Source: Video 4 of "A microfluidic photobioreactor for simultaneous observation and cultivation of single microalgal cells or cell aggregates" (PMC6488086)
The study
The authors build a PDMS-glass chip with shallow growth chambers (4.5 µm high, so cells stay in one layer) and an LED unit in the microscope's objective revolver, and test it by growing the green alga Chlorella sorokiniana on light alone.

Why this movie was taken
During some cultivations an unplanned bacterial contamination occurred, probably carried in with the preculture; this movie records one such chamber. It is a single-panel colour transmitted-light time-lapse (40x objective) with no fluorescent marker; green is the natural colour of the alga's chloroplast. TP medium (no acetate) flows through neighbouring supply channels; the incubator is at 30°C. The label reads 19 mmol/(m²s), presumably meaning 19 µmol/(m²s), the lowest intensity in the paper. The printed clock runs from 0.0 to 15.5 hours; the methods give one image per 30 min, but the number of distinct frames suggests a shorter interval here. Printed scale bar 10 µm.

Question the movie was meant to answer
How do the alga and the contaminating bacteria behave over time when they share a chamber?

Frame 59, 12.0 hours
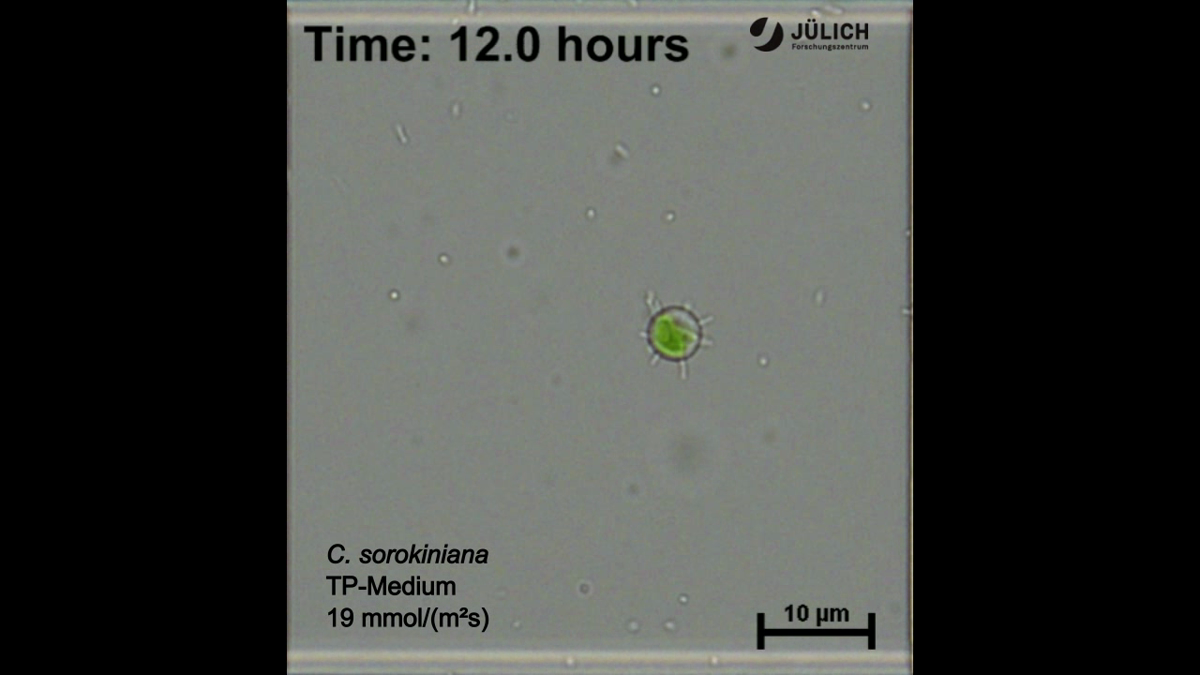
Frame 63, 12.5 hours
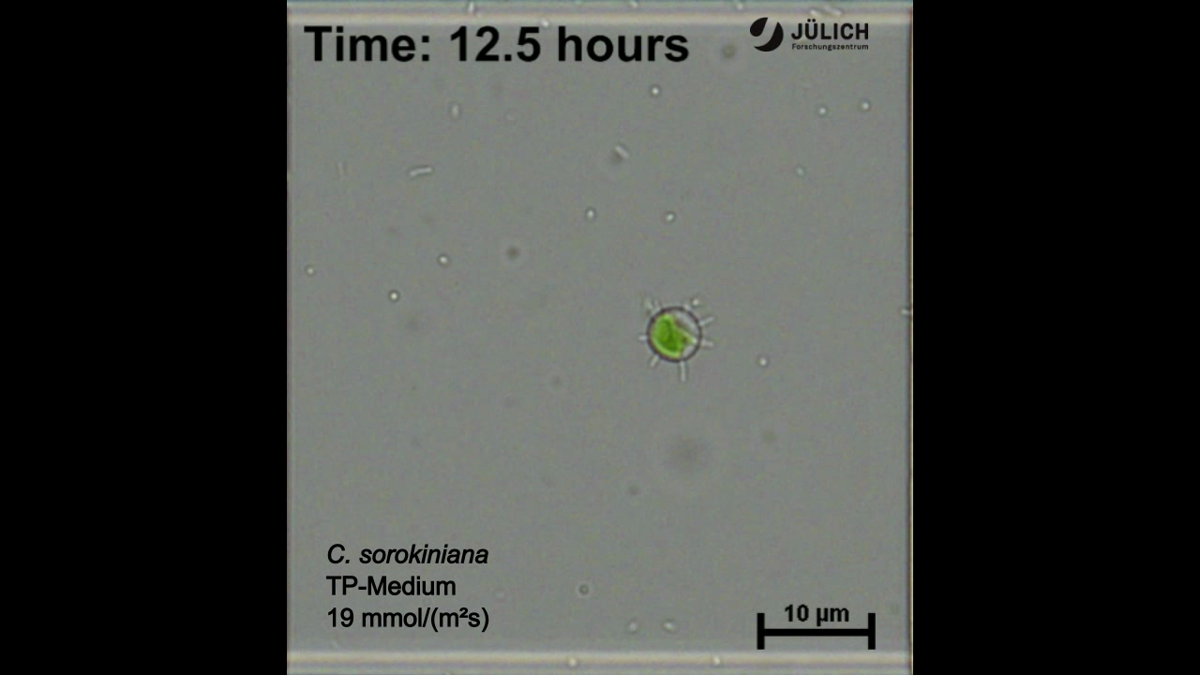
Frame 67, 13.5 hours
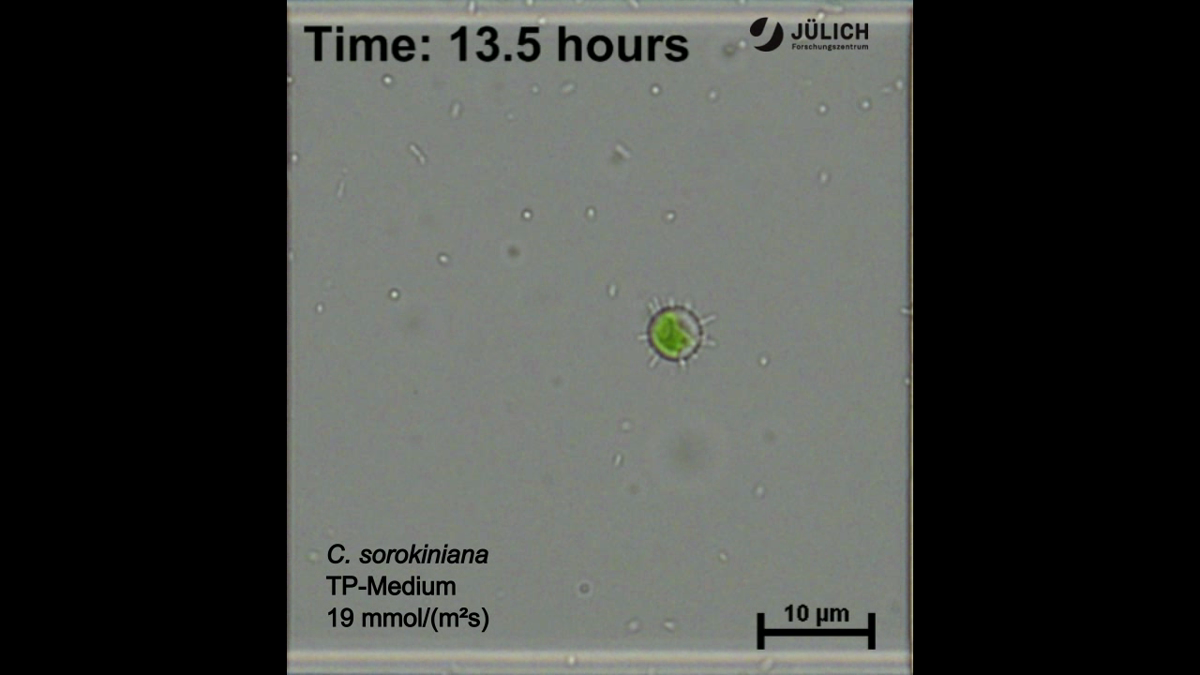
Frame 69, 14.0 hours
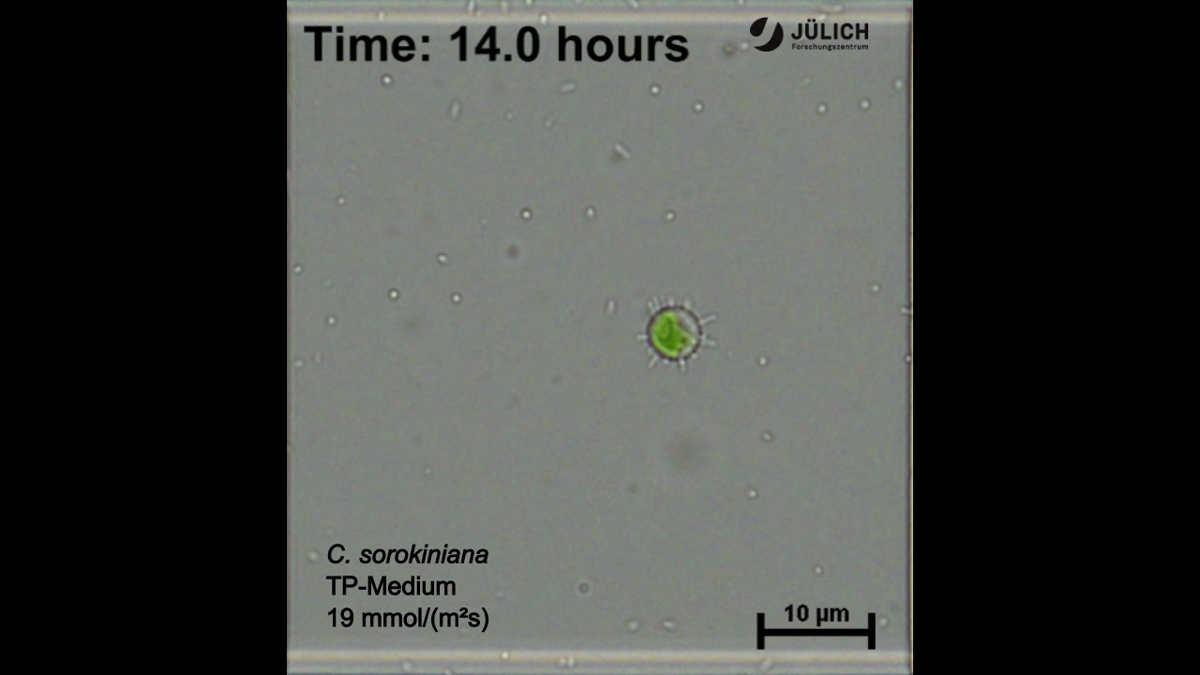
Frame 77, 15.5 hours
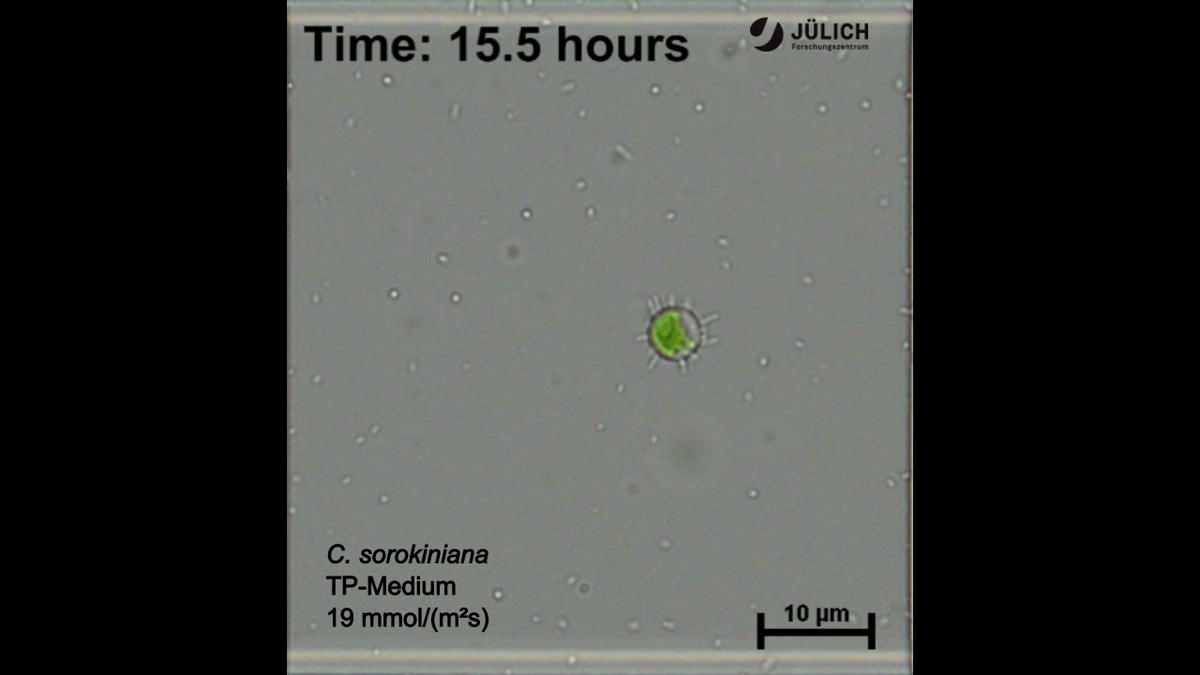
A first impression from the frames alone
A rod stands end-on from the chamber's side wall, giving a side view of polar attachment to the chip. Seen: from about 11.5 h a short body projects perpendicular from the wall at one height and is still there at 15.5 h. It has the same posture as the rods on the alga. The summary treated upright rods on the glass as a guess because they are seen end-on. This wall-bound cell shows the geometry from the side, on a surface that gives no algal carbon. Inference: pole-first holding is a property of the bacterium and not a specific response to the algal wall, so the round glass residents may well be standing rods.

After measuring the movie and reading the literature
Two contaminant rods stand on the chip walls
Two rod-shaped bacteria stand out for hours from bare plastic edges of the chip, much like the bristle-like rods on the algal cell, so this posture probably needs no algal surface, although the species and the glue are untested.

What cannot be settled comes first. The movie has one focal plane, no adhesin stain and no species identification, so bonding by the pole, its chemistry and the kinship of wall and algal rods are untested. There is one contaminated chamber and no replicate.

What is seen is simple. The first reader's wall rod is real. Its site is at noise or control level through 11.0 h and occupied in 9 of 9 images from 11.5 to 15.5 h. It lies 6-14 degrees from the wall normal throughout, and its visible part grows from 9 to 12 pixels outward. A second rod was missed: on the step at the upper channel it appears at 6.0 h and keeps its near-perpendicular angle in 20 of 20 images, although its free end may be cropped by the frame. Moulding defects are unlikely, since both sites were empty earlier and the S1 notches are fixed from the start.

The count limits the claim. Of six lasting bodies at the right side wall, one is a clear upright rod, two are short and oblique, and three are nearly round; none lies along the wall. The left wall has no upright rod. So two rods on two PDMS edges adopt the posture of the rods on the alga. The best explanation is end-on adhesion that does not require algal contact. A rod lying on the floor with one end at the wall remains the main rival.

The extension to round bodies on the glass is an even bet. Twelve of 16 long-lived residents are round, and 11 of these 12 but none of the four elongated ones are bright, as end-on rods would be. But the round ones do not lengthen in view, as resting cocci also would not, and many bodies seen only once are round too. The one round body that became a rod was dim. The four elongated residents lie flat or tilted and lengthen, so upright holding is not universal. Vampirovibrio is described as coccoid off its host, which keeps the coccus reading alive.

The wall is not a carbon-free control, because it shares the small chamber with the alga. The rods argue only against a need for contact.

The source paper shows radial rods on the alga in Fig 4D and describes no wall cells in the passages read. Upright attachment on chip glass is established in Caulobacter, and single-pole attachment to living and inert surfaces in Agrobacterium. This is a modest new case of a known behaviour, useful as a caution against reading radial rods as specific parasitic docking.

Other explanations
(1) Rod lying on glass or ceiling and abutting the edge at a right angle: about 0.22. For: 4 of 16 residents lie visibly elongated and lengthen in place. Against: same geometry on two edges; 0 lasting rods lie along the right wall. (2) Wall defect or debris: about 0.03. Against: both sites empty earlier; S1 notches are fixed from the first frame. (3) Cell pushing nose-first or trapped by flow: about 0.05. Against: hours at one point and angle. (4) Chance mix of attachment angles by a sticky but not polar cell: about 0.05; two cells cannot set a distribution. (5) Round residents are cocci or a second species: about 0.4 for that part. V. chlorellavorus is described as coccoid when free and vibrioid on its host (PMC4451040). Against a coccus-only free phase: 7 of 13 detections tracks before 10 h have aspect 2.7 or more, but 5 of 13 are 1.4 or less.

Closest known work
Nearest: PMC6581867 (opened). Caulobacter in microfluidic channels; attached swarmer cells most often stand upright, perpendicular to glass, and holdfast gives permanent attachment. Same: upright end-on holding on chip surfaces. Differs: known species and mechanism, no alga. PMC4018554 (opened): Agrobacterium, stable single-pole attachment to plant tissue and abiotic surfaces. PMC12727192 (opened): Bradyrhizobium, single-pole attachment to host and non-host roots. PMC4641667 (opened): Phaeobacter inhibens, polar polysaccharide at the attaching pole. PMC4451040 (opened): V. chlorellavorus, pad on Chlorella, cocci when free. PMC4913114 (opened): V. chlorellavorus in ponds; other epiphytes may be mistaken for it. What is left as new: only that a contaminant of a Chlorella chamber shows the posture on PDMS (2 rods) as well as on the alga.

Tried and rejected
Fixed-background segmentation of the wall rod failed in several late images because edge brightness alternates; replaced by same-image background. The automatic wall detector on S1-S3 was spoiled by drift in S1 and S2, so it is no control; a check crashed; strips were then judged by eye. Left-wall 'parallel rods' from the census were wall texture at the main site. The upper-left rod (8.0-13.0 h in part) looked tethered but shifts and leaves; not used. Median brightness 42 against 25 over all detections counts cells repeatedly; the per-track count is used instead. 'A surface that gives no algal carbon' is rejected as a nutritional control: the wall shares the chamber with the alga, and glass-bound rods lengthen.

